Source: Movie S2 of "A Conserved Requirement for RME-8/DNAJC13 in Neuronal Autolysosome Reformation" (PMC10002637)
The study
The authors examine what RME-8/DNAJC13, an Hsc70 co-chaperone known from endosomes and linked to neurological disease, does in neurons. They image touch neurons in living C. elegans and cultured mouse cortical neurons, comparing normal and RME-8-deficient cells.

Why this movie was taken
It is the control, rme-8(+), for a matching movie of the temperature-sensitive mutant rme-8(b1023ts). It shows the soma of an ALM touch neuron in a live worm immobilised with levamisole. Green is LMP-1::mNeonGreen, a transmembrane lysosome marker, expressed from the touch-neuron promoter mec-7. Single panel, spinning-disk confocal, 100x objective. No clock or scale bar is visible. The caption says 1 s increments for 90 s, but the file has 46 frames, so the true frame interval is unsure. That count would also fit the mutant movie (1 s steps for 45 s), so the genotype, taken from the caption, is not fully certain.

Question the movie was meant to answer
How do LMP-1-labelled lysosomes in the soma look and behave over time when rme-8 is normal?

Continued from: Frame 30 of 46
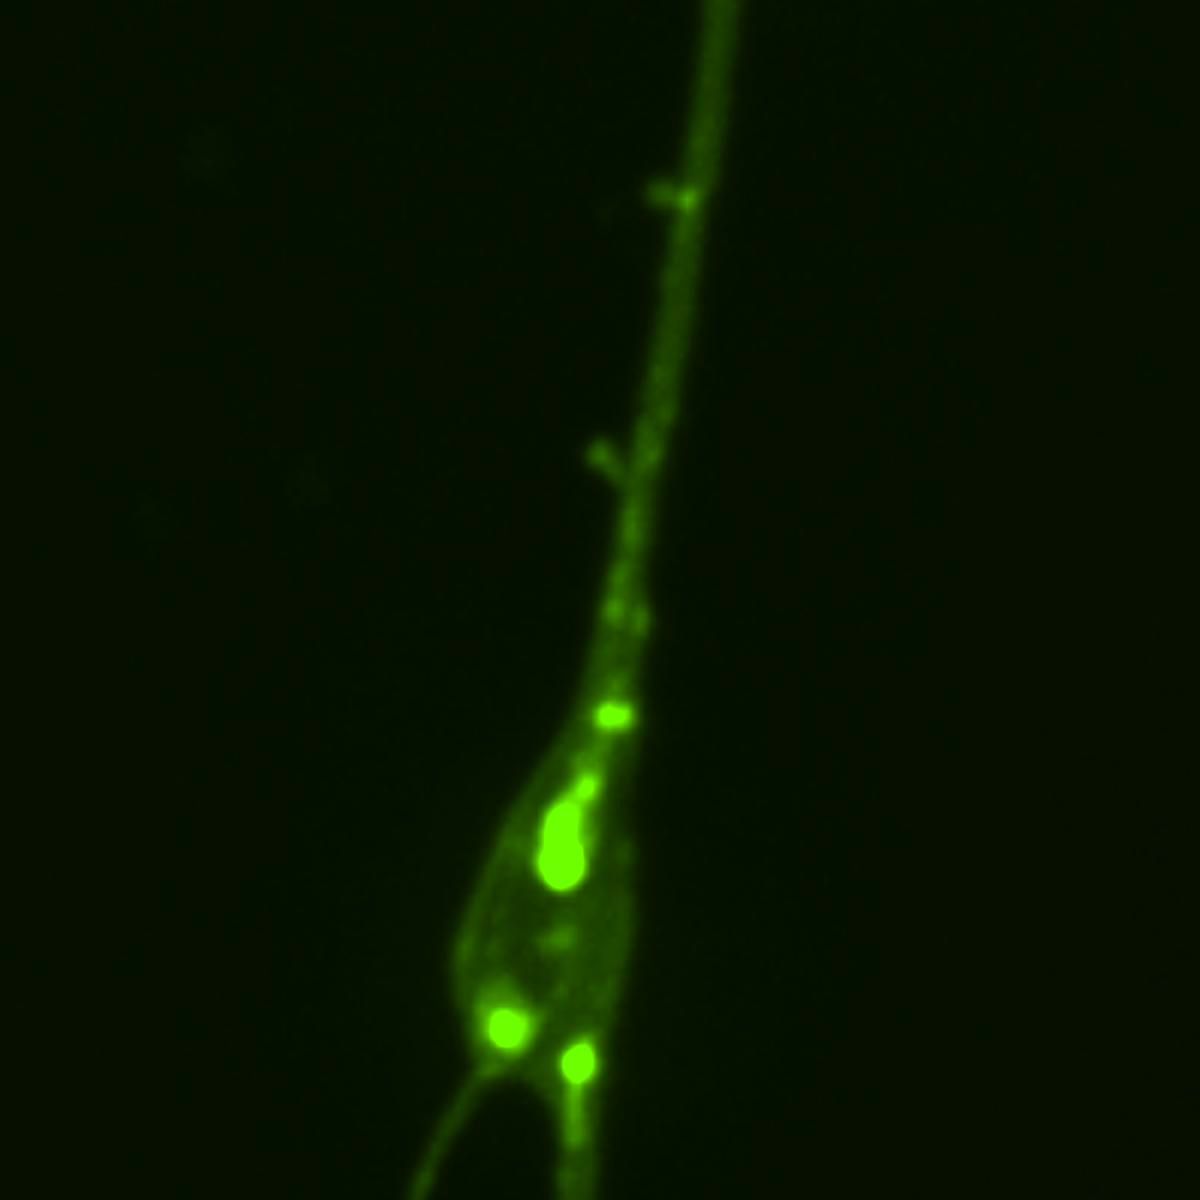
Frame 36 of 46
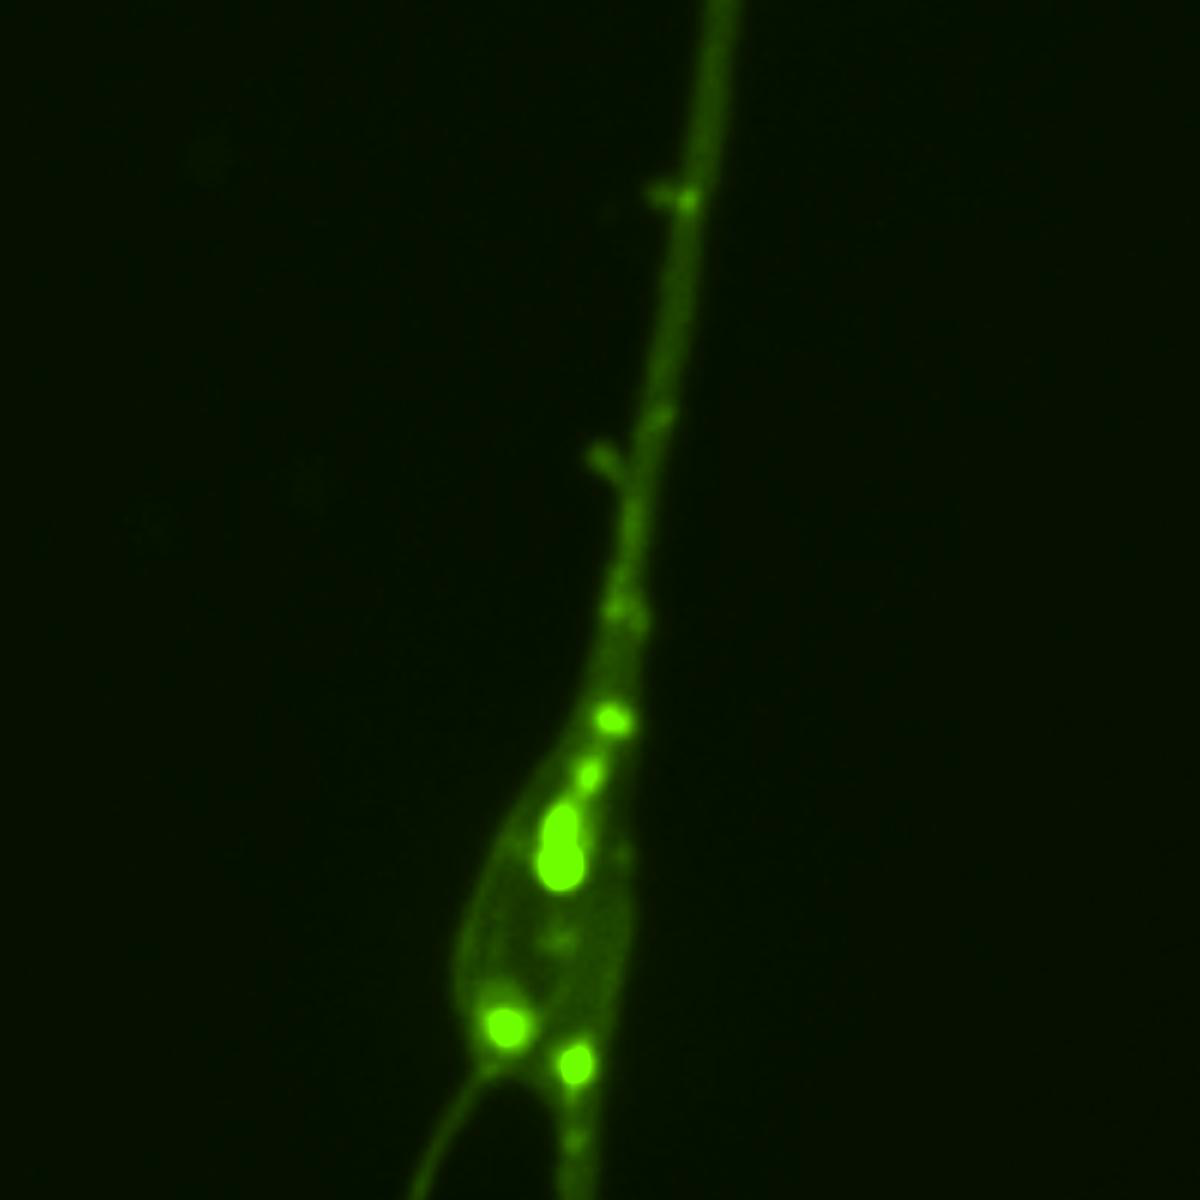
The outer lysosome at the thick neurite's base appears to release a small carrier into the neurite. Its outward nub becomes a separate faint punctum that moves away from the soma over two frames, and the cluster of puncta ahead then brightens as the punctum disappears. This is the best candidate here for scission of lysosomal membrane followed by an outward motor run, although a separate carrier passing behind the lysosome would look similar.

The inner lysosome touches the large two-lobed body and then withdraws, so their docking was reversible. Contact is closest just after the last note. The inner body then backs toward its outer neighbour, most of it early, but stops short of its original place, with a brighter LMP-1 bridge than before the approach. Full fusion did not occur. A brief "kiss-and-run" exchange, known from late endocytic organelles in other cells (PMC8186482), is possible, but LMP-1 marks membrane and cannot show content transfer. The clearer waist in the large body also argues against a completed merger there.

The single lysosome stretches a pointed tip into its neurite as the strand ahead of it breaks within one frame, then rounds up. The punctum left beyond the gap is the one present from the start, no brighter than it was then, so this fits a tubule retracting rather than shedding a piece. The outer lysosome tilts and rounds while staying near its post.

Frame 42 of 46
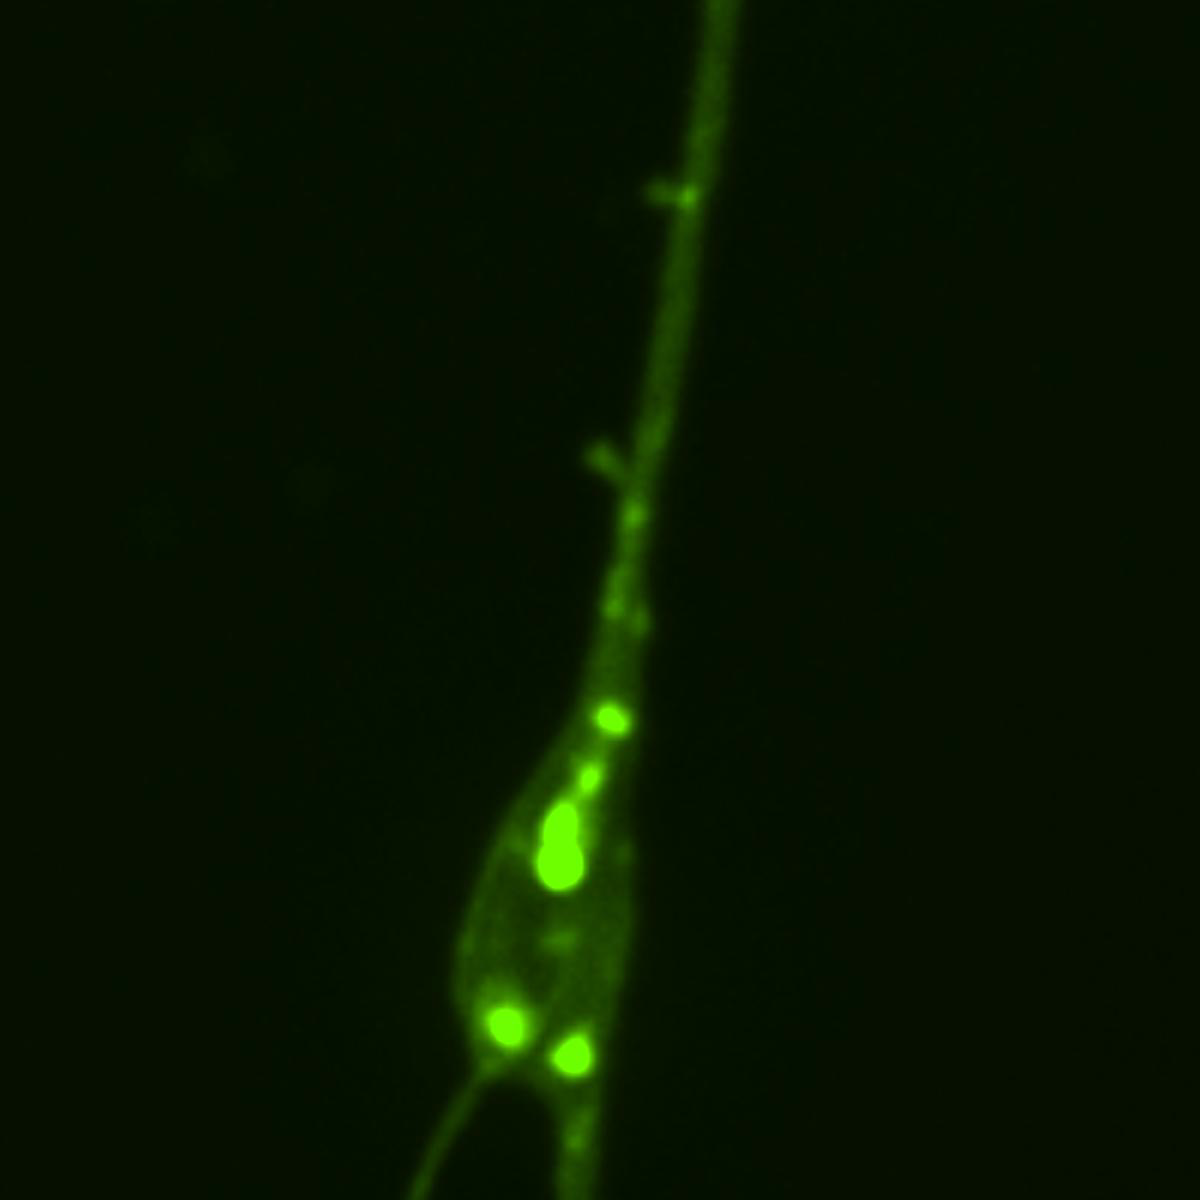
The single lysosome now reaches back toward the soma, reversing its pull into the neurite. A thin LMP-1-positive extension appears on its nucleus-facing side early in the interval and persists for several frames while the body edges back by less than its own width. The extension is then gone, leaving a blunt tip. As in the earlier move into the neurite, a protrusion precedes the body, which fits a motor-drawn tubule pulling the lysosome along before being reabsorbed; a passing carrier is still possible. No fragment appears on this side. The long-standing punctum on the neurite side stays separate.

In the thick neurite, a small carrier runs outward, away from the soma. A bright spot leaves the cluster that had brightened earlier, advances over three consecutive frames, then slows near the base of the side bud and stays bright. It could be the cargo released by the outer lysosome, moving on after a pause, though identity through the cluster cannot be followed. Farther out, a fainter punctum drifts the opposite way, toward the soma, so traffic here runs in both directions.

The inner lysosome dips toward the large two-lobed body again near the end, by about a quarter of its own width, and the bridge brightens for one frame before it backs off. Contact is therefore recurrent rather than finished.

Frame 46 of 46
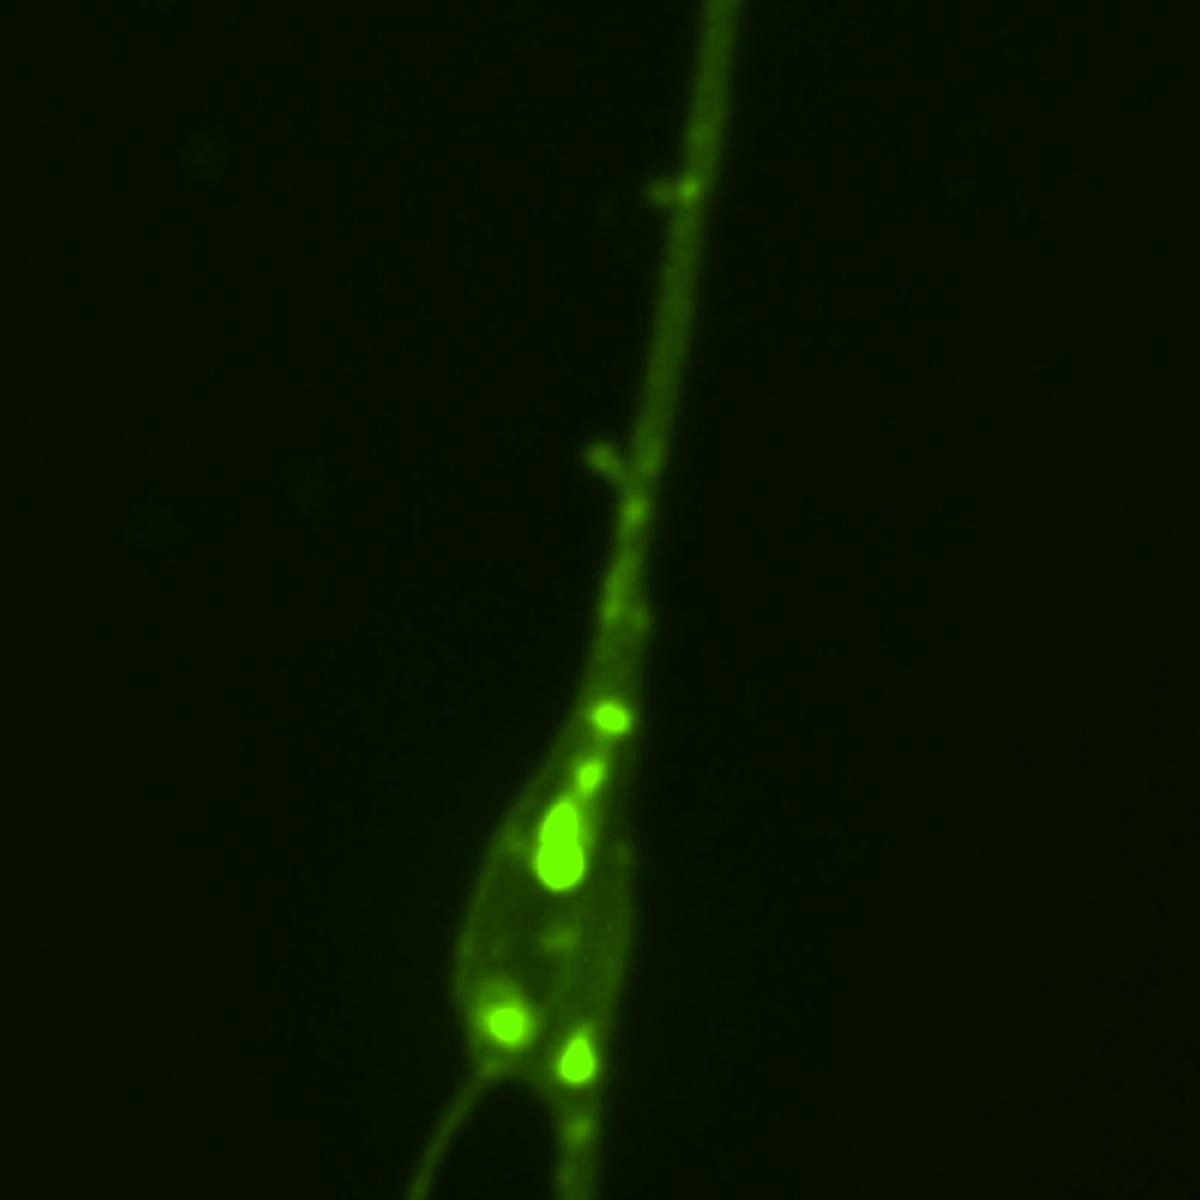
The single lysosome turns again, easing back toward its neurite, so its reach into the soma was another brief excursion. It stretches into a teardrop, mostly midway through the interval, with its narrow end toward the soma, and shifts by a fraction of its width. The other large lysosomes do not follow. A tapered trailing end fits a motor pull against a tether or leftover tubule behind it. The punctum ahead sharpens and sits slightly closer, yet remains separate, as it was when the movie began.

The rounded lysosome keeps its dim compartment alongside. The inner lysosome makes one more small dip toward the large two-lobed body and backs away, ending closer to it than at the start and with a stronger bridge between them. In the thick neurite, the carrier that ran outward has come almost to rest.

Across the movie, this soma keeps a few large, mostly anchored lysosomes that make short reversals, transient contacts and probable tubules that retract, with one likely carrier release and no confirmed fusion. The companion movie captioned as the rme-8 mutant shows a different cell, whose long LMP-1 tubules cross much of the soma from first frame to last. The contrast suggests that normal RME-8 keeps such tubules short-lived, but it is one cell of each.

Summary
The neuron's soma maintains a degradative centre of a few LMP-1-rich lysosomes around a probable nucleus. Motors, tethers and contacts between neighbours probably set their behaviour. The movie spans about 45 s at 1 s per frame, or 90 s at 2 s; the interval is uncertain.

By frame 12 the single lysosome at the soma's far end has slid nearly one body length into the adjacent neurite, as its tail lengthens into a strand that reaches a stationary punctum present since frame 1. The strand lasts, with a break at frames 19–20, until it collapses at frame 32. The lysosome reaches briefly back toward the soma (frames 36–42), then turns again and ends as a teardrop. A small carrier shuttles along the cell edge, then vanishes from its post between frames 21 and 22, probably moving out of focus. The inner lysosome at the thick neurite's base creeps toward the two-lobed body, touches it around frames 30–31, withdraws by 36, and dips toward it again at 41 and 43. Its outer neighbour grows a nub that leaves as a small punctum moving outward (frames 30–32), and another bright spot runs outward at frames 38–40. The bright pair rounds into one body. Most large lysosomes stay anchored.

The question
Largely, for one cell. Normal somatic lysosomes here are few, compact and brightly LMP-1-positive, with long-lived positions (compare frames 1 and 46). They make short, reversible moves and contacts (frames 12, 24, 30–36). Slender extensions appear mainly on the single lysosome (frames 1, 9–31, 37–40) and are probable tubules, about one or two body lengths long, that retract. The punctum ahead of that lysosome is not a scission product, since it precedes the strand and ends no brighter. The best scission candidate is the punctum leaving the outer lysosome; fusion is not confirmed. The companion movie captioned as the mutant is a different cell with long tubules persisting throughout, which matches its caption and makes a swap of the two files unlikely. The contrast fits a role for RME-8 in limiting or resolving lysosomal tubules, but one cell per genotype, one focal plane, saturation and uncertain timing prevent rates and firm causal claims.

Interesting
First, a dim, rounded compartment persists beside the bright pair as it becomes a single sphere (clear in frames 36 and 46). It may be an endolysosome or autolysosome low in LMP-1, or a lysosome below focus. Confidence that it persists is high; its identity is a guess. Z-stacks with RAB-7, LGG-1 and a pH-sensitive reporter would tell.

Second, the inner lysosome contacts the two-lobed body, separates, and approaches again (frames 24–43). This could be kiss-and-run or simple touching. Confidence in the approach and retreat is high, in exchange low. Photoactivating LMP-1 in one body, or labelling its contents, would show whether anything passes.

Third, a punctum leaves the outer lysosome into the thick neurite (frames 30–32), the cluster ahead brightens, and a bright spot later leaves that cluster outward (frames 38–40). The soma may be supplying the process with lysosome-derived carriers. Confidence in the outward steps is good; that it is one cargo, cut from the lysosome, is a guess. Photoconverting LMP-1 on the outer lysosome, with faster volumetric imaging in both genotypes, would test it.

